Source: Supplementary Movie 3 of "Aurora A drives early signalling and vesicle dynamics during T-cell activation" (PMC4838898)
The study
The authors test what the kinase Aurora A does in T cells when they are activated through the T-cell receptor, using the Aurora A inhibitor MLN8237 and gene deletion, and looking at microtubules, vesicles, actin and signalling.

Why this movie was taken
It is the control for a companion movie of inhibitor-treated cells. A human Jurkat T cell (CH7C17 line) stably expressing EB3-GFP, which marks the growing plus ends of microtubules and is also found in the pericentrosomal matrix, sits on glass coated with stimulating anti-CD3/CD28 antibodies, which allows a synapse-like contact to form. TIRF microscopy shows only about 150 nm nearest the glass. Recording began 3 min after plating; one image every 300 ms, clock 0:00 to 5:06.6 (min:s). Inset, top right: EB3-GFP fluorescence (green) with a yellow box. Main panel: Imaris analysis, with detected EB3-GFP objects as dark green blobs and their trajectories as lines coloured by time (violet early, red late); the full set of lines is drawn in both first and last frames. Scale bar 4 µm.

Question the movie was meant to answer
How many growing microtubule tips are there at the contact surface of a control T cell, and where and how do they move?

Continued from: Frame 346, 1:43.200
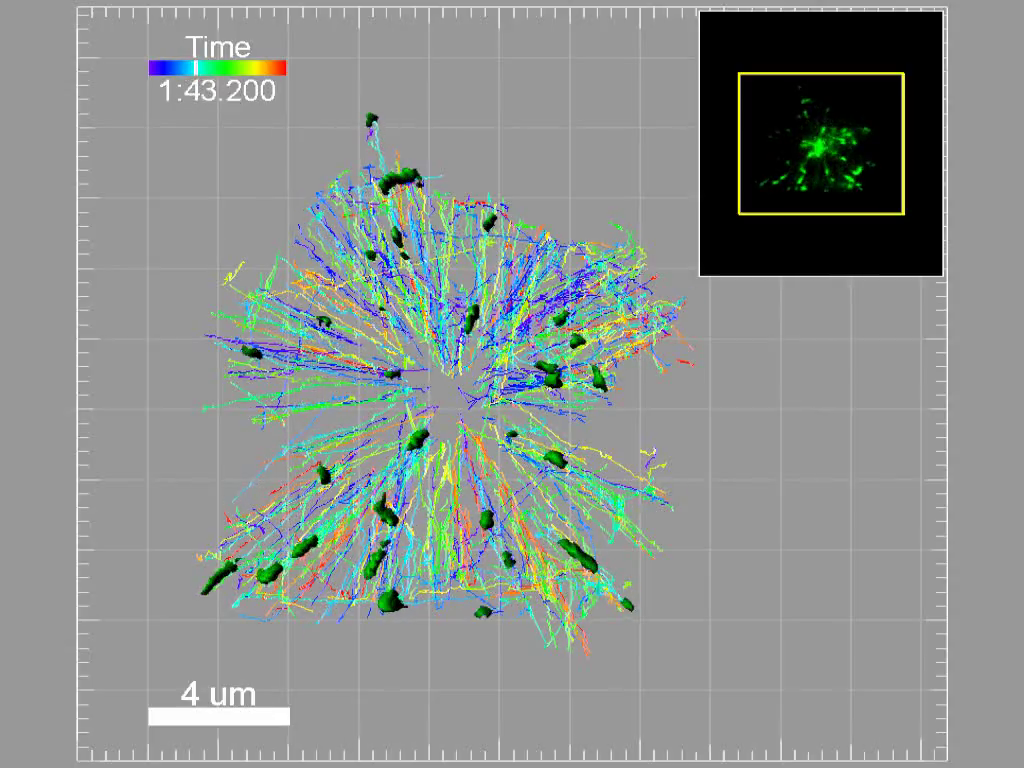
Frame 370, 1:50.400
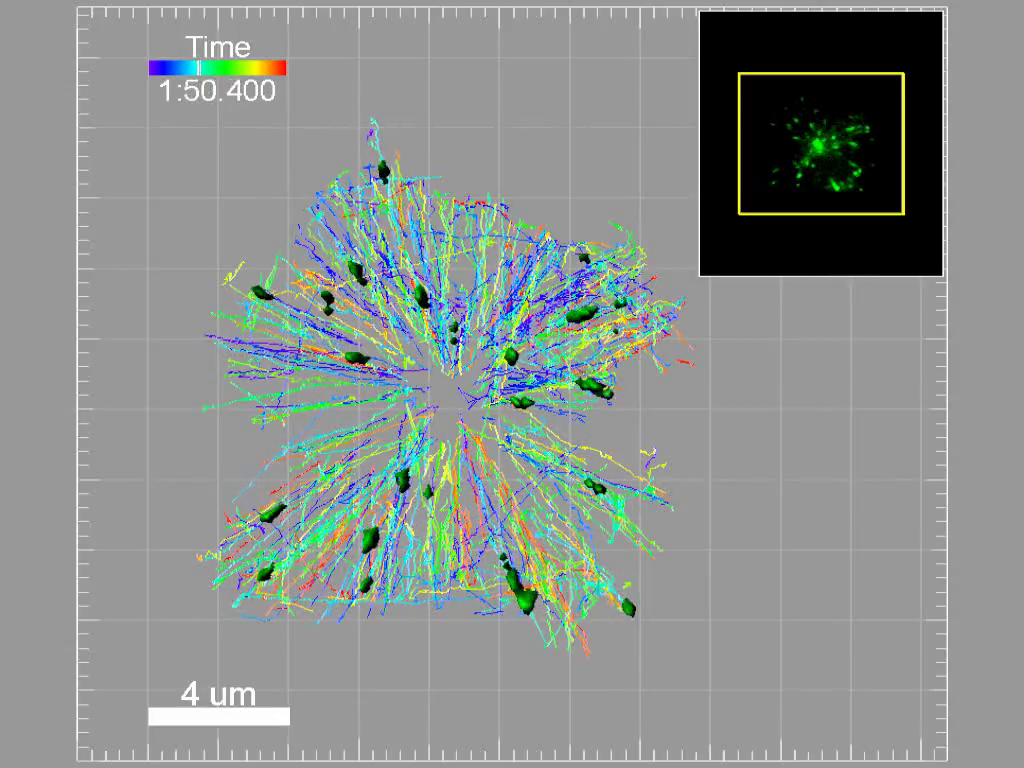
Another cohort of growing microtubules is finishing at the cell edge, in the half of the contact opposite the narrow extension. On one flank there, three comets in a line converge into one long object near the margin, which then shrinks to a small remnant. Comets beside it along the edge also lose their EB3. The fluorescence fades there too, so the drop in total detections from about 31 to 25 is probably partly real. A neighbouring large object still advances at about 0.35 µm/s, though two tips may have merged into it, while a tip on the adjacent corner lingers at the edge for several seconds.

At the extension, the stalled tip loses its EB3 by 1:45. The comet at its base moves about 1 µm sideways along the margin, shrinking until it vanishes by 1:49, which supports redirection followed by loss of growth. Another tip then reaches that base at about 0.25 µm/s.

On a third flank, one tip grows steadily at 0.3 µm/s to the outer contact while another nearer the centrosome manages about 0.17 µm/s, so speeds still vary between neighbours.

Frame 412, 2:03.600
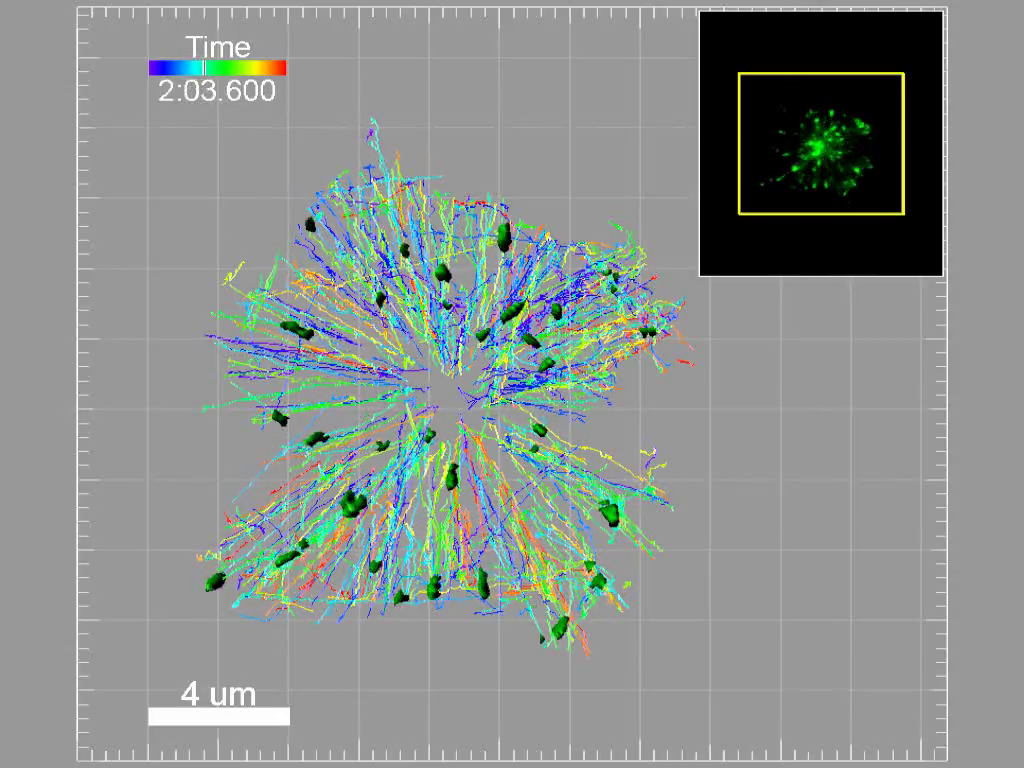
Growing microtubules are refilling most sectors faster than the edge removes them, so detected tips rise from about 25 to 34 and EB3 comets in the fluorescence spread around the centrosome. One new comet appears beside the pericentrosomal focus at about 1:59 and moves outward at 0.2 µm/s.

Routes are reused again. A tip enters the narrow extension at roughly 0.25 µm/s and loses its EB3 by 1:57, sooner than its stalled predecessor. In the opposite half, the large merged object advances at 0.3 µm/s, shrinks and vanishes at the margin by 1:57, and a successor reaches the same area at similar speed.

On the flank beside the extension, two tips follow nearly the same radius. The leader keeps 0.3-0.4 µm/s until close to the margin, then shrinks and disappears. The follower slows from about 0.35 to 0.15 µm/s more than 1 µm short of that endpoint, still with a large comet. The outer edge alone therefore probably does not set slowing; local obstacles such as actin, or a retracted margin, could contribute.

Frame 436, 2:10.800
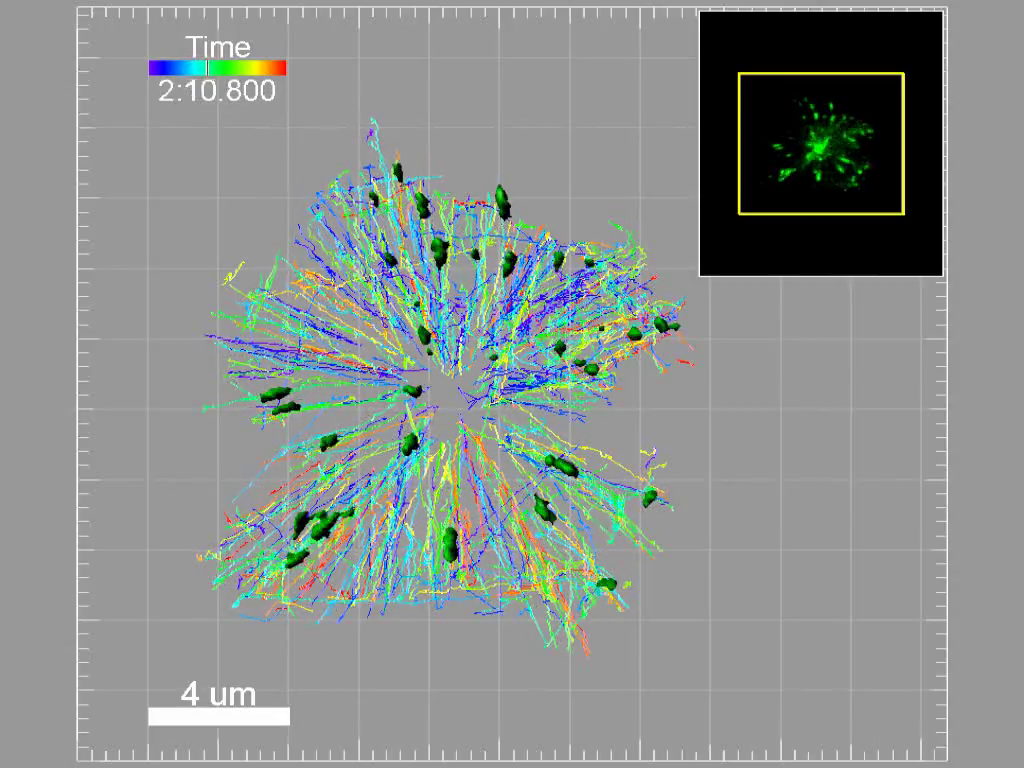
The growing array has emptied along the margin opposite the narrow extension while new tips advance behind it, so total detections hold near 33. Of about nine tips at that edge, most lose their EB3 by 2:07 and one remains. The fluorescence thins there too, which fits another finishing cohort. A successor is already halfway out, growing steadily at about 0.26 µm/s, and a large object on the adjoining flank splits into several comets, so it was again overlapping tips.

On the extension side, two neighbouring tips advance about 2 µm toward the margin at nearly 0.3 µm/s. The slowed follower, still with a large comet, continues at about 0.14 µm/s and reaches roughly where its leader ended. That weakens my retracted-margin idea and leaves a local obstacle, or a property of that microtubule, as likelier.

A tip emerges beside the pericentrosomal focus at 2:08 and moves outward at about 0.3 µm/s; another nearby manages only about 0.1 µm/s.

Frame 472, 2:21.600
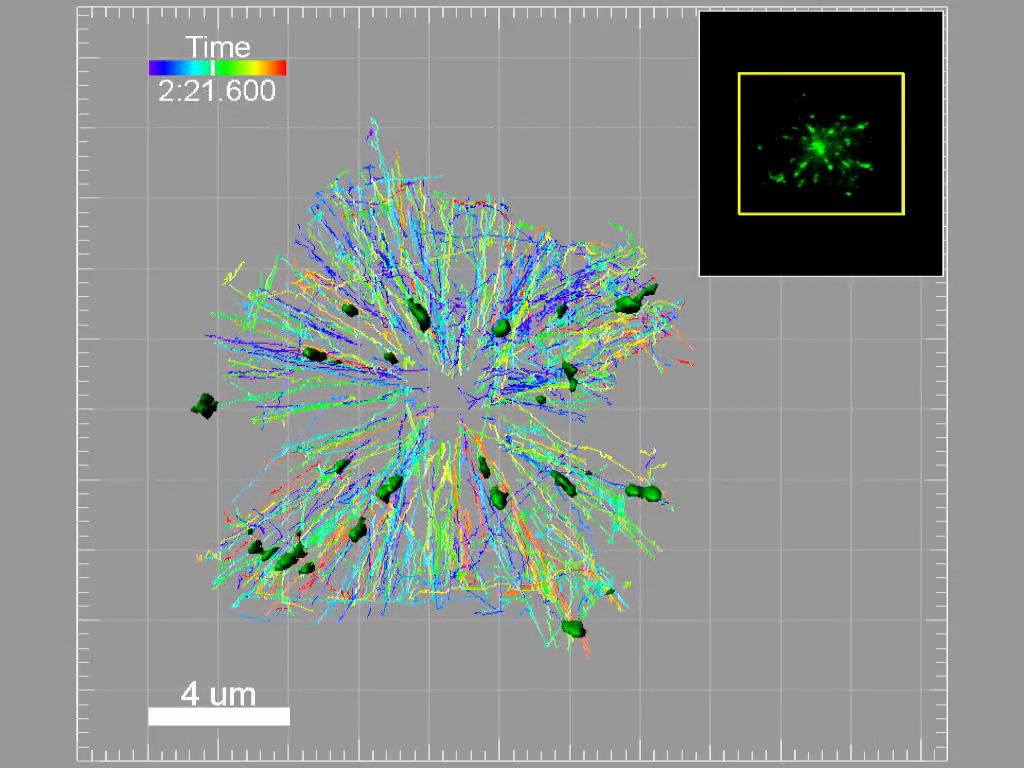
The growing array peaks and then loses a whole outer cohort on the side with the narrow extension. Detected tips rise briefly to about 38 between 2:12 and 2:15, when separable comets in the fluorescence also increase, then fall to about 23. Four or so comets bunch at that margin by 2:15, shrink to small remnants by 2:18 and are gone now. The fluorescence thins there too, so the loss is probably largely real. In the opposite half, the lone successor reaches the edge and loses its EB3 by 2:18. Replacement has begun but lags: several comets are moving out from the pericentrosomal region toward the emptied margin, the clearest at about 0.2 µm/s.

Routes are reused on a side flank, where one tip trails another along nearly the same line, both at about 0.2 µm/s. The leader drops out of detection by 2:21, while a third comet appears behind them.

Endings still differ. At one corner, a large EB3 object barely advances after 2:18 without losing signal, and on another flank a tip reaches the farthest margin and persists as a rounded blob. Both are consistent with tips held or bent at the edge, or with overlapping arrivals.

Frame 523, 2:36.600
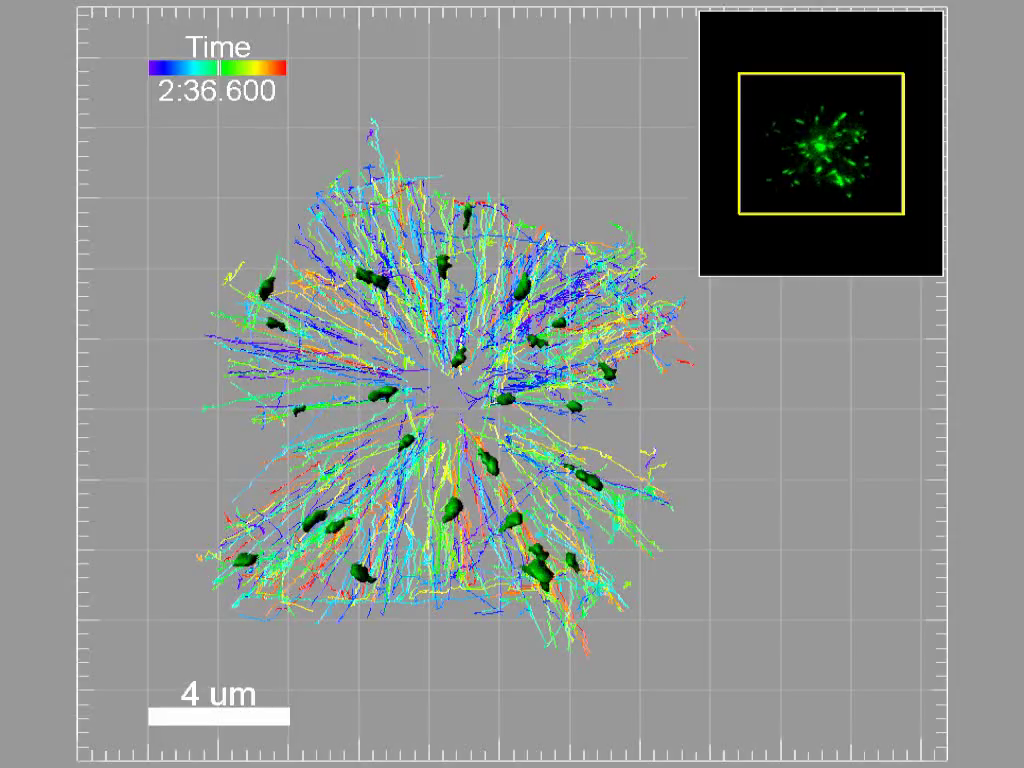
The growing array is handing over to a new generation around most of the contact, so detected tips stay mostly between 23 and 30 while old cohorts finish. The two rounded EB3 objects held at separate stretches of margin shrink and vanish by 2:26, so any capture at the edge was brief. Most of a corner cluster is gone by about 2:31. On another flank, a margin cohort dwindles to one remnant by 2:34 and then disappears.

Successors already follow. Two tips trail each other on the radius that led to one lost margin object; the leader advances at about 0.25 µm/s while its comet shrinks before it reaches the edge. The emptied extension side refills to mid-radius, and others leave the pericentrosomal region at about 0.2 µm/s.

Opposite the extension, one tip grows across the radii instead of along them. Between about 2:23 and 2:35 it covers roughly 3 µm at 0.25 µm/s, drifting from near the margin to about 4.4 µm from the centrosome, so its microtubule has probably been turned back from the edge or curves through that sector. A large EB3 object forms on that side as neighbouring comets converge. Its brighter fluorescence suggests overlapping tips rather than one faster-growing microtubule.

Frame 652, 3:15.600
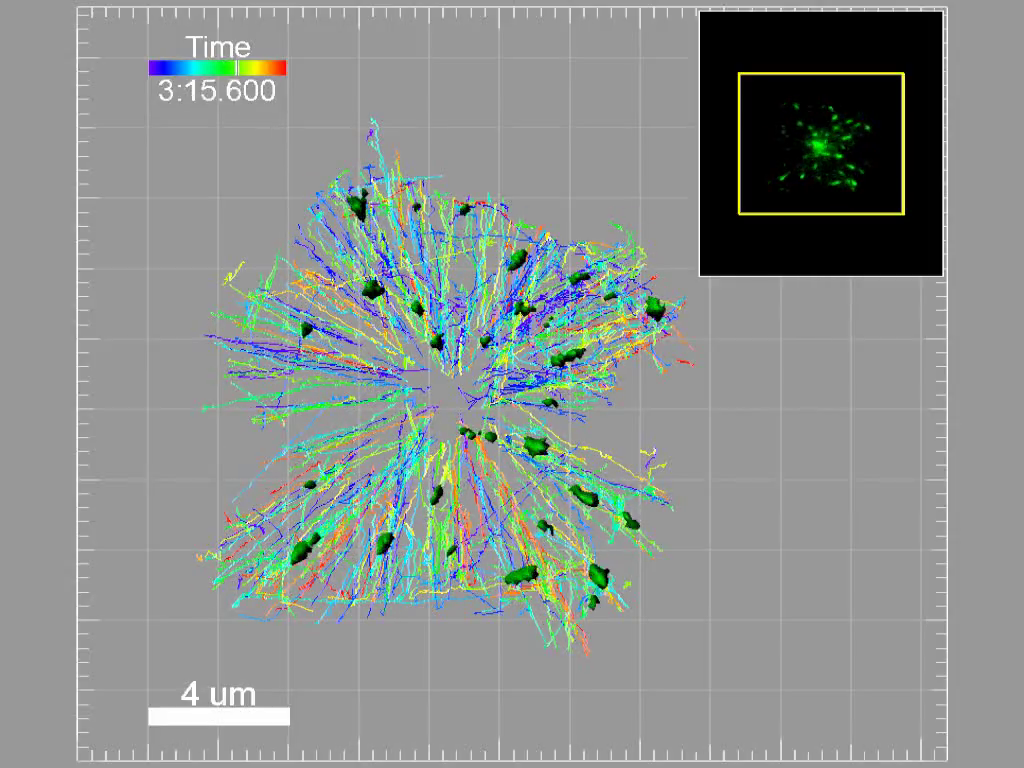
The growing array goes through a lull and then recovers: detected tips fall from about 26 to 20 by 2:49, climb to about 30 by 3:00-3:07, dip for a few seconds near 3:09 and return to about 30. The fluorescence also dims in the first lull, so part of that loss is probably real or reflects a focal shift. At 3:09 it shows no matching loss of EB3 comets, so the second dip is probably a lapse in detection rather than in growth.

The large object opposite the narrow extension advances about 1.8 µm to the far margin at nearly 0.3 µm/s, then loses its EB3 by 2:49. On the extension side, a tip leaves the pericentrosomal region around 2:55 and probably reaches the edge by now, averaging 0.2 µm/s. Its cohort has dwindled to one large object and two remnants, with three successors behind.

Sectors are out of step. One lateral flank stays nearly empty after its last tips finish, while new comets emerge beside the focus across the centrosome. Opposite the extension, an EB3 object now lies elongated along the margin, consistent with redirection or overlapping arrivals.

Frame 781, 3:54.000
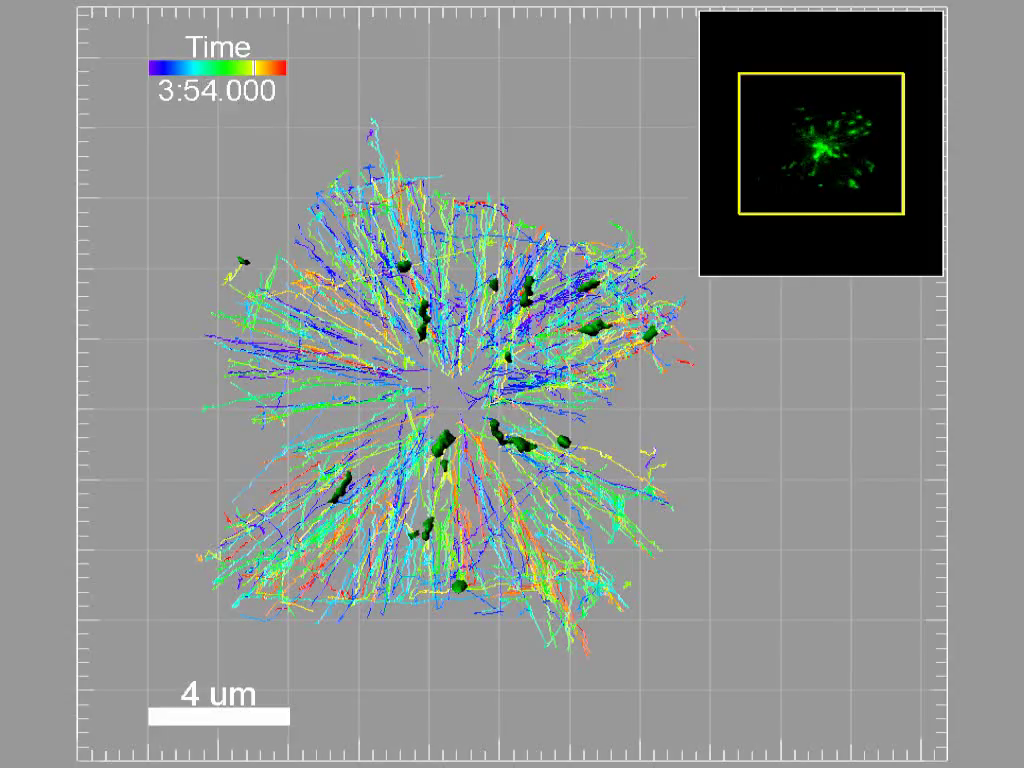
The growing array regenerates, then enters another lull: detected tips range mostly between 20 and 30 until about 3:47, fall to about 14 by 3:50 and reach 17 now. Several remaining tips lie close to the centrosome, and the EB3-rich focus has short arms, so a new generation is probably starting out as the old one finishes. Missed detections overstate the loss, although part of the EB3 that persists at one corner opposite the extension comes from spots that have stayed in place since the start, so they need not be growing tips.

The nearly empty lateral flank refills with about five tips by 3:28, so its silence was temporary. On the neighbouring flank, one comet can be followed from beside the focus almost to the margin, about 6.5 µm at 0.22 µm/s, and it shrinks to a remnant by 3:47.

Growth is not always radial. On the extension side, an elongated comet crosses the radii well inside the margin, covering nearly 2 µm at about 0.25 µm/s after 3:47. At the edge opposite, another EB3 object moves sideways along the margin, at about 0.2 µm/s from 3:43 and then about 0.1 µm/s, with a gap in detection, again consistent with redirection. At the far tip of the lateral flank, a third lingers at least 6 s, apparently curving as it creeps on.

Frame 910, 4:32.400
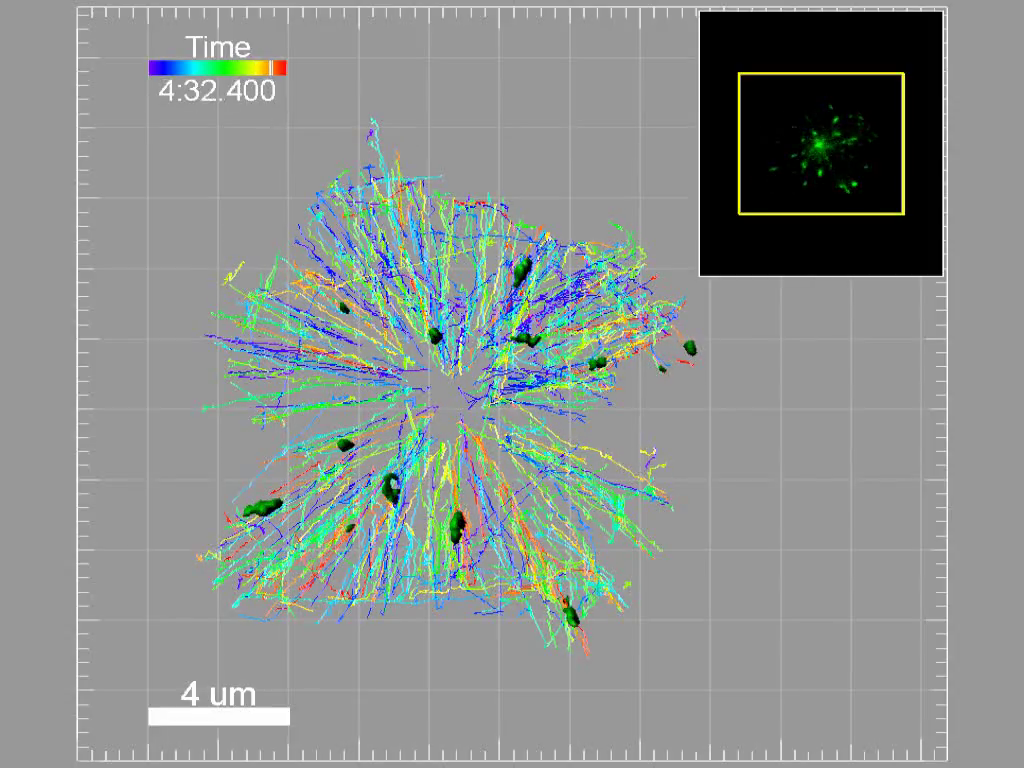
The growing array goes through two more refill-and-finish cycles, each recovering less fully: detected tips rise from about 17 to 28 by 4:01, fall to about 15 by 4:13, recover to about 24 by 4:25, then drop to about 13. The EB3 signal at the contact has also dimmed steadily, so bleaching probably contributes, and the fluorescence still shows comets where the analysis finds none. The decline is therefore not clear evidence of less growth. The curving tip at the lateral flank loses its EB3 by 4:01.

Beside the focus, one EB3 object swings round the centre instead of outward between about 3:55 and 4:02, which suggests a microtubule curving close to the centrosome.

On the lateral flank nearer the extension, comets crowd together by 4:07 and dwindle by 4:13, then two successors advance in line at roughly 0.2-0.3 µm/s. The follower is probably the remnant now seen well short of the margin, another ending the edge cannot easily explain.

Opposite the extension, a corner cohort of long comets peaks around 4:20-4:26 and is reduced to one large object. There, and on the originally crowded side, late tips reach beyond most earlier tracks, suggesting small local advances of the cell edge, although the membrane is unlabelled.

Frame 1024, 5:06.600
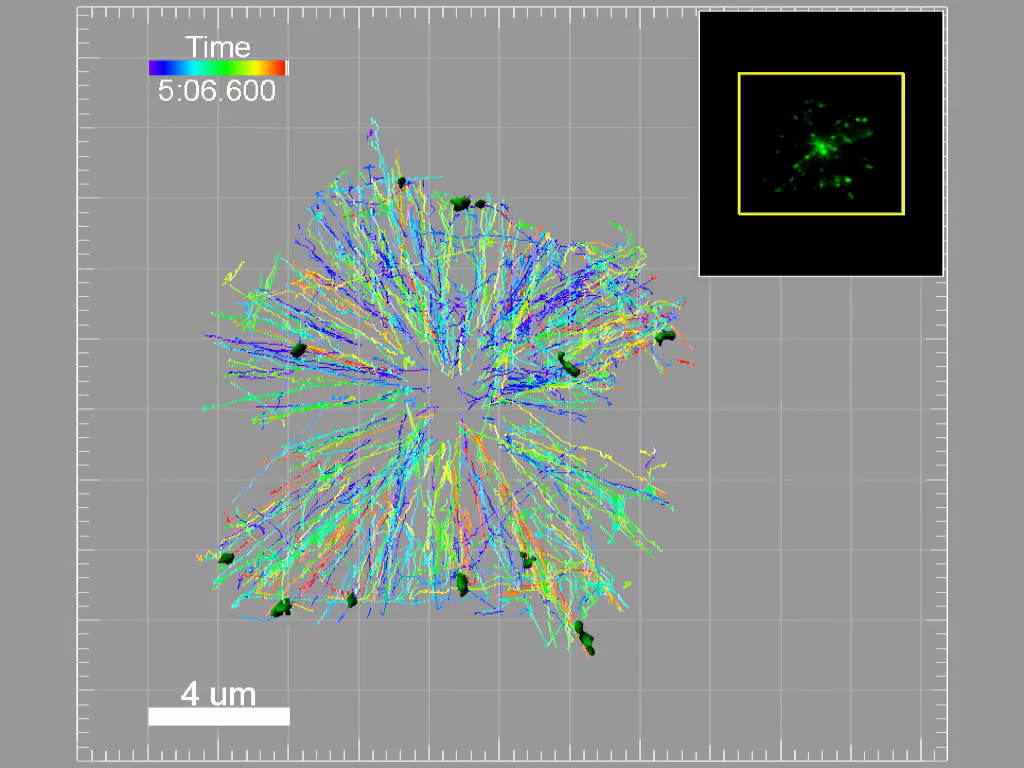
The array passes through its deepest lull and completes one more, smaller cycle of growth. Detected tips rise slightly, fall to about 9 near 4:40, climb to about 22 by 4:57 and end at about 13, almost all near the margin. At 4:40 the fluorescence is at its dimmest and its comets are unusually few, so that lull is at least partly real or a loss of focus. The final drop is different: the fluorescence keeps its short EB3 comets around a bright pericentrosomal focus, so nucleation or regrowth probably continues, and the analysis probably drops tracks cut short by the recording's end.

Opposite the extension, tips file outward along one radius, the leader at about 0.14 µm/s and a follower at 0.2 µm/s. Neighbouring comets converge at a corner by 5:01, then shrink at the edge. On the originally crowded side, a long comet runs across the radii rather than along them, at nearly 0.4 µm/s over the last 6 s. At the extension-side margin, an EB3 object shifts slightly sideways, consistent with redirection.

Over five minutes, the uninhibited cell therefore sustains centrosome-centred, mostly radial growth with a few tips crossing the radii, roughly 9-39 detected tips and repeated replacement.

